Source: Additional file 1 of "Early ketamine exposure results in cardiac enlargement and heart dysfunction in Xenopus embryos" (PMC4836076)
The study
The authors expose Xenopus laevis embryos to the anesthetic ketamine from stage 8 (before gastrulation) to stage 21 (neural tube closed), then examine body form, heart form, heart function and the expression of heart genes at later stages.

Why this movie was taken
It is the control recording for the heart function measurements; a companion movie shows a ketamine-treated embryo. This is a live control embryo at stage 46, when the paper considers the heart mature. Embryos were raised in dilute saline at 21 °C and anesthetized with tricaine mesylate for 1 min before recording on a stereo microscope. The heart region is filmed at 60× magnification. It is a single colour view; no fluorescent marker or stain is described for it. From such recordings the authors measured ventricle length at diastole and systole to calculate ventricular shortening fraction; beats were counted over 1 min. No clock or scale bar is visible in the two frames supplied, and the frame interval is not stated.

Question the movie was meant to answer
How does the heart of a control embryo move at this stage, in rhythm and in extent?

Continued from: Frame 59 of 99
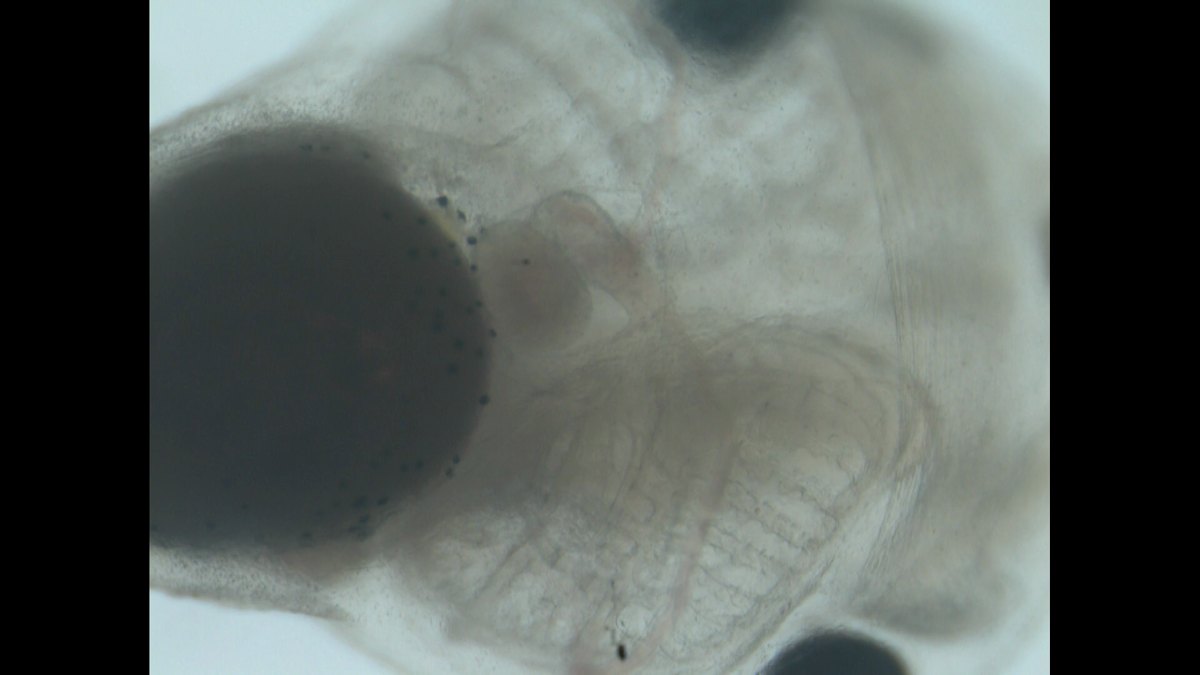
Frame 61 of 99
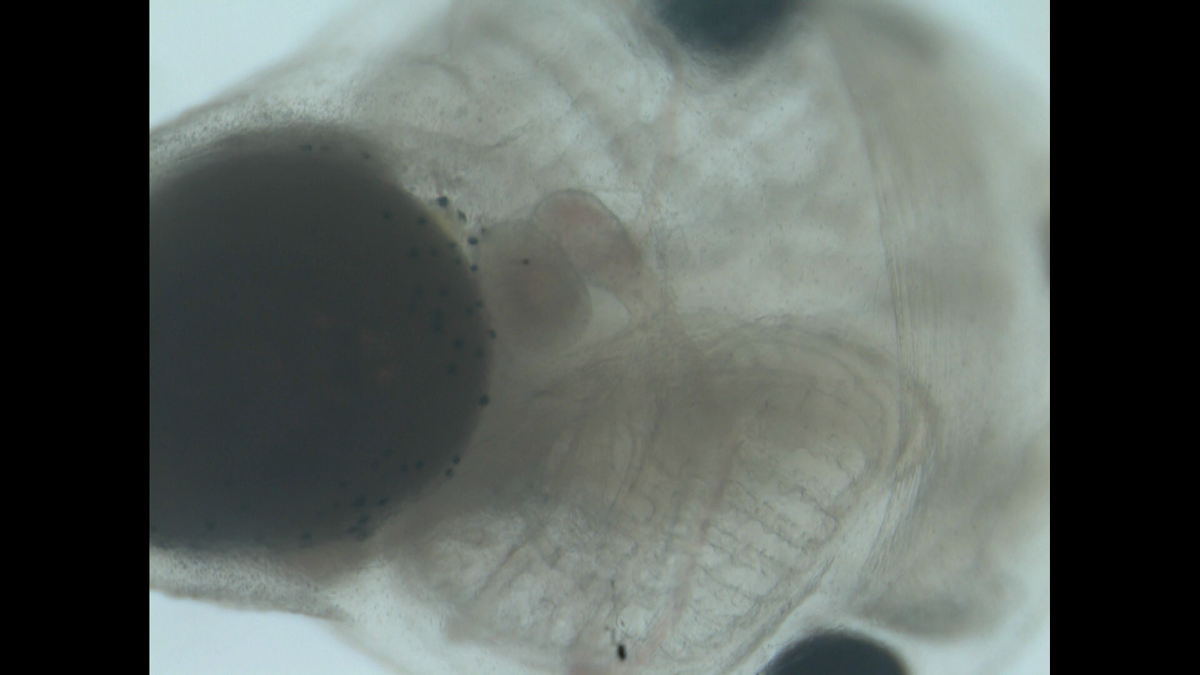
The ventricle continues ejecting and the outflow tract reaches its full, stretched state, probably late in systole. The ventricle's core loses its remaining redness and becomes an even grey-brown, while tinted blood spreads through the tract's bend and its outer wall rounds outward. Most of the filling is already done one frame after frame 59, and the last step is smaller, so transfer seems to slow as the tract fills.

The pale layer under the bend's outer wall thins as the blood column widens. Soft cushion tissue and matrix would do this if the growing lumen pressed and spread them outward; a thick, stiff wall would change less. The tract is probably acting as an elastic reservoir, storing part of the stroke before its own muscle squeezes.

Blood now builds up in the bend without the head-side pool growing clearly, so the ventricle is the likely main source, and any backflow is probably small. The ventricle's free edge again moves very little, so its paling remains the clearer sign of ejection.

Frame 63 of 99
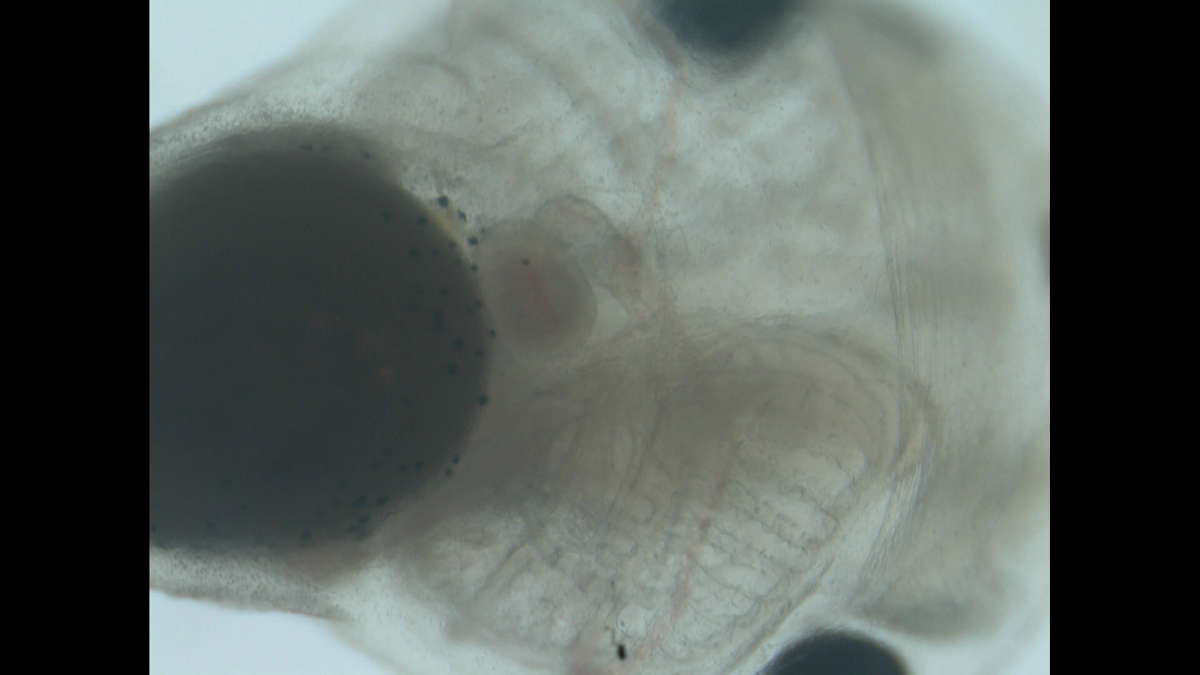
The outflow tract squeezes its stored blood toward the aortic arches while the ventricle relaxes and refills. The full bend collapses within one frame interval, its wall sinking and its tint shrinking to the head-side end, then changes little in the next. Such an abrupt emptying fits contraction of the tract's own muscle after passive stretch, with recoil perhaps helping. Pale tissue now occupies most of the bend, as expected if the soft cushions close together as the lumen narrows, which would also limit backflow.

During the collapse the ventricle widens to its full reach into the pericardial space and reddens diffusely, out to its apex. In the next frame it stays wide, but its tint sharpens into a narrow red streak along the core. Earlier beats show the same step followed by an inward movement of the free edge. The streak is therefore probably blood squeezed from between the trabeculae into the central lumen as contraction starts, although late atrial inflow could add to it. The ventricle is then at about its full diastolic length.

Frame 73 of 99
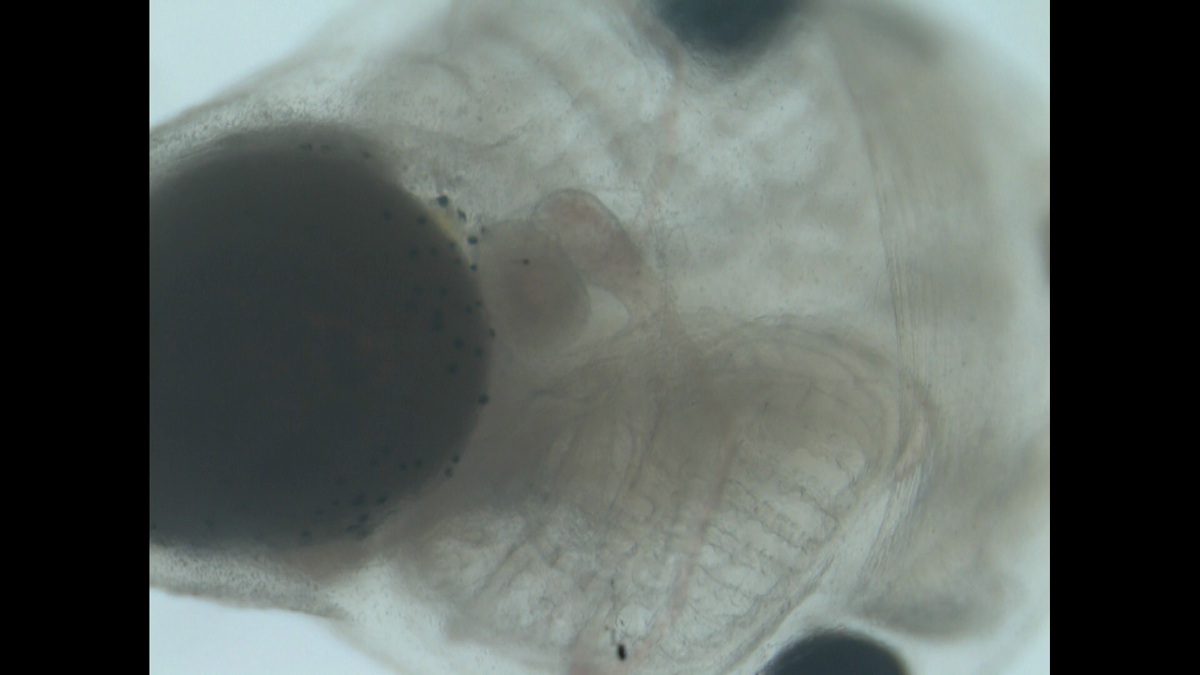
The heart has repeated its beat with no visible loss of filling, and it now stands in ventricular systole, with the outflow tract stretched again by the ventricle's stroke. The ventricle is paler and its free edge has drawn in, widening the pericardial space, while tinted blood fills the tract from its bend to the head-side end, about as fully as one beat earlier.

Between those two fillings, the ventricle starts to redden and widen while the tract is still swollen. The tract then collapses within one frame interval. A relaxing ventricle would be expected to draw blood back from a full tract, so the cushions or valves at their junction are probably already closed, although neither they nor the flow is resolved.

The latest two collapses are about seven frames apart and the two before that about six. With whole-frame sampling, this difference is too small to show an irregular beat.

The ventricle's gut-side edge is obscured, so the visible inward movement probably underestimates its shortening.

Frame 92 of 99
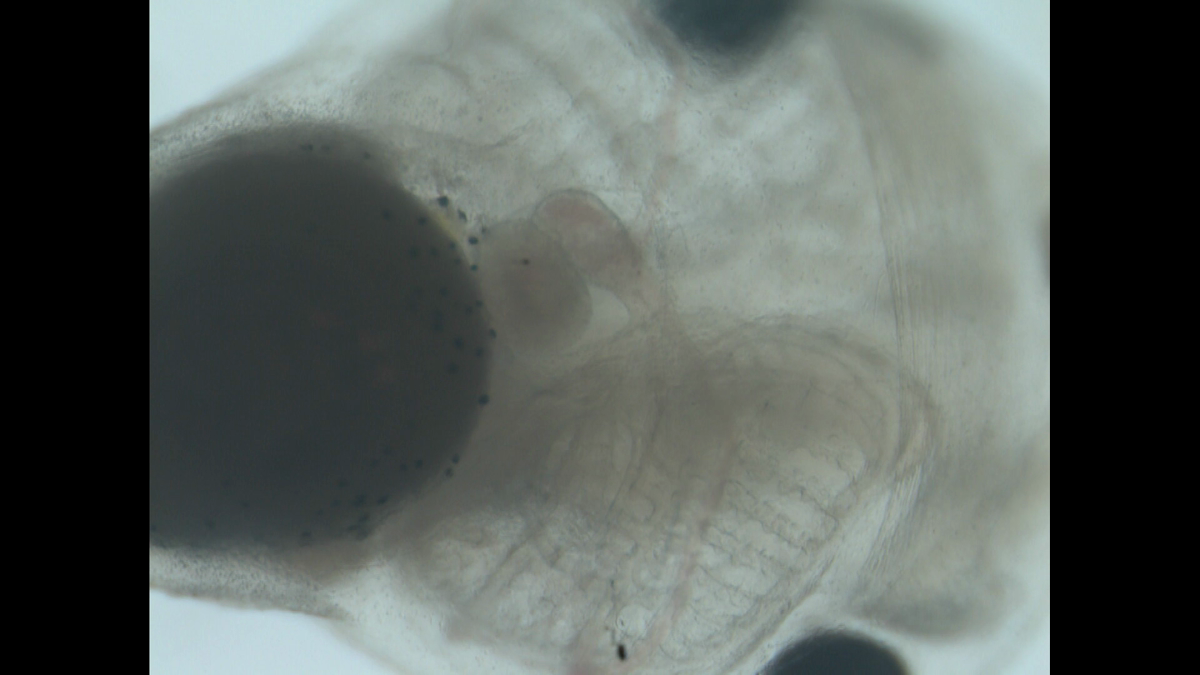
The heart is keeping the same beat at the same reach, and it again stands in late ventricular systole with the ventricle's stroke held in the outflow tract. The ventricle is as pale and drawn in as at frame 73, and the tract's bend is about equally full. Successive tract fillings remain about six frames apart, which suggests steady pacemaking and conduction, with no visible weakening under tricaine.

Within the latest beat, the tract collapses in one frame interval as the ventricle reddens. The ventricle's core then concentrates into a red streak, and the tract stays narrow for about two more frames before refilling. Roughly half the beat is thus left for ventricular filling and early contraction, probably enough for calcium to be cleared and the muscle to relax. As refilling starts, the ventricle pales and the tract's wall lifts together, again fitting forward transfer.

The ventricle's free edge still moves little, so this view supports regular rhythm better than a precise shortening value.

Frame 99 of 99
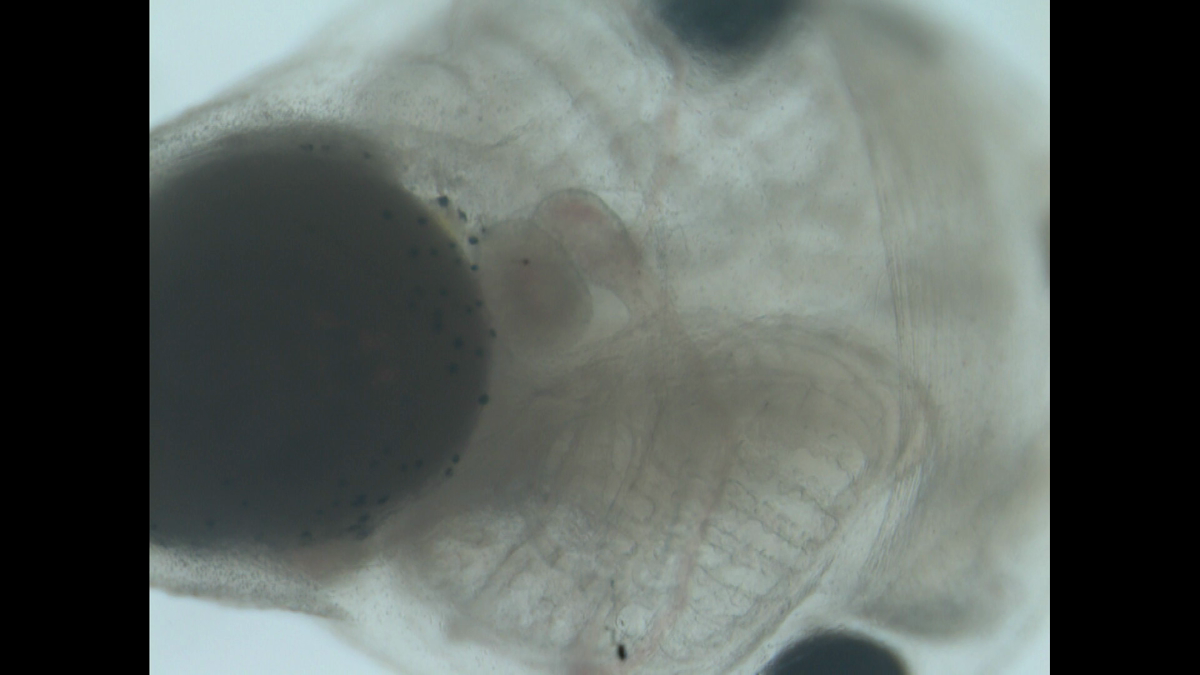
The heart completes another full beat and ends as the ventricle starts to relax, with its stroke still held in the outflow tract. The bend is about as full as at frame 92, but the ventricle is slightly redder, so atrial blood is probably already entering. The swollen tract shows no collapse back toward the ventricle, consistent with closed cushions or valves between them.

Within the beat, the tract collapses in one frame interval as the ventricle reddens and widens. The redness then gathers into a central streak, and the ventricle's free edge draws in while the tract's bend is still sunken and pale. Only afterward do the tract's wall and its tinted blood rise together, as the ventricle's core pales. Ventricular narrowing therefore leads visible filling of the tract, which fits early contraction pressing blood from the trabeculae into the lumen before strong ejection.

Matching phases fall about seven frames apart here. This control heart beats regularly, with full alternation between chambers and no visible decline under tricaine. Its ventricular edge moves only modestly, and without the frame interval I cannot give a rate.

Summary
The single ventricle and the outflow tract work as two pumps in series. The ventricle widens and reddens diffusely as it fills. Its blood then gathers into a central streak and its free edge draws in, mostly before the tract's bend fills. The tract then swells with tinted blood as the ventricle pales, probably acting as an elastic reservoir. The ventricle starts to widen again while the tract is still full. The tract then collapses toward the aortic arches, mostly within one frame interval, probably by its own late contraction. Valves or cushions probably limit backflow, but they are not resolved.

The tract is full at frames 1 and 99, recharging at frame 7, and emptied beside a reddened ventricle at frames 51 and 63. The kymograph crosses the tract and shows 15 collapses, from frames 2–3 to frames 93–94. They are mostly 6 or 7 frames apart, once 5, averaging about 6.5. No beat is dropped and neither filling nor the ventricle's reach declines. Regular pacemaking and conduction are inferred from this, since electrical activity was not recorded. The whole animal shifts for one frame at frame 52, which makes a false step in the kymograph.

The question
The movie answers this partly. The rhythm is clear in relative terms: the control heart beats regularly, with the chambers alternating in every beat sampled. The kymograph shows this best, and full-tract frames 1 and 99 against emptied-tract frames 51 and 63 show the two phases. Without a frame interval, beats per minute cannot be given.

Extent is less clear. The tract's excursion is large and repeatable. The ventricle's free side draws in by roughly a twentieth of its apparent width between frame 63 (wide) and frames 1 and 99 (drawn in), and its apical side moves somewhat farther. The gut-side edge is obscured and sampling is coarse, so these are partial movements and not a shortening fraction. The movie alone says nothing about ketamine. In the companion recording of a treated embryo the beat takes about 8.5 frames; this would be a rate about a quarter lower if both were filmed at the same frame rate, which is not stated.

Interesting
1. The tract fills in steps but collapses mostly within one frame, after the ventricle begins to widen. This could mean delayed contraction of its own muscle, with recoil contributing. I am moderately confident. Its head-side end reddens before the bend in many beats, perhaps through a small backflow or a hidden channel; lunged amphibians have a spiral fold dividing the tract (PMC9604109). High-speed calcium imaging of both chambers, with blood-cell tracking, would test both ideas.

2. The ventricle reddens out to its apex and rim, then its blood gathers into a central streak (frame 63) as the free edge starts inward, while the tract is still pale. Contraction may first squeeze blood from between the trabeculae into the lumen, with late atrial inflow as the alternative. A length-based measure could then miss part of the stroke. I am confident of the order, moderately of the cause. Light-sheet or optical coherence imaging could compare volume with length in the same beats.

3. Collapses average about 6.7 frames apart in the first half and 6.3 in the second. The companion movie shows no such shortening, which argues against an effect common to both recordings, but dropped frames here could still mimic it. I am moderately confident of the trend and have low confidence that the heart is speeding up as tricaine wears off. Timestamped, longer recordings during tricaine washout and at steady dose would test it.

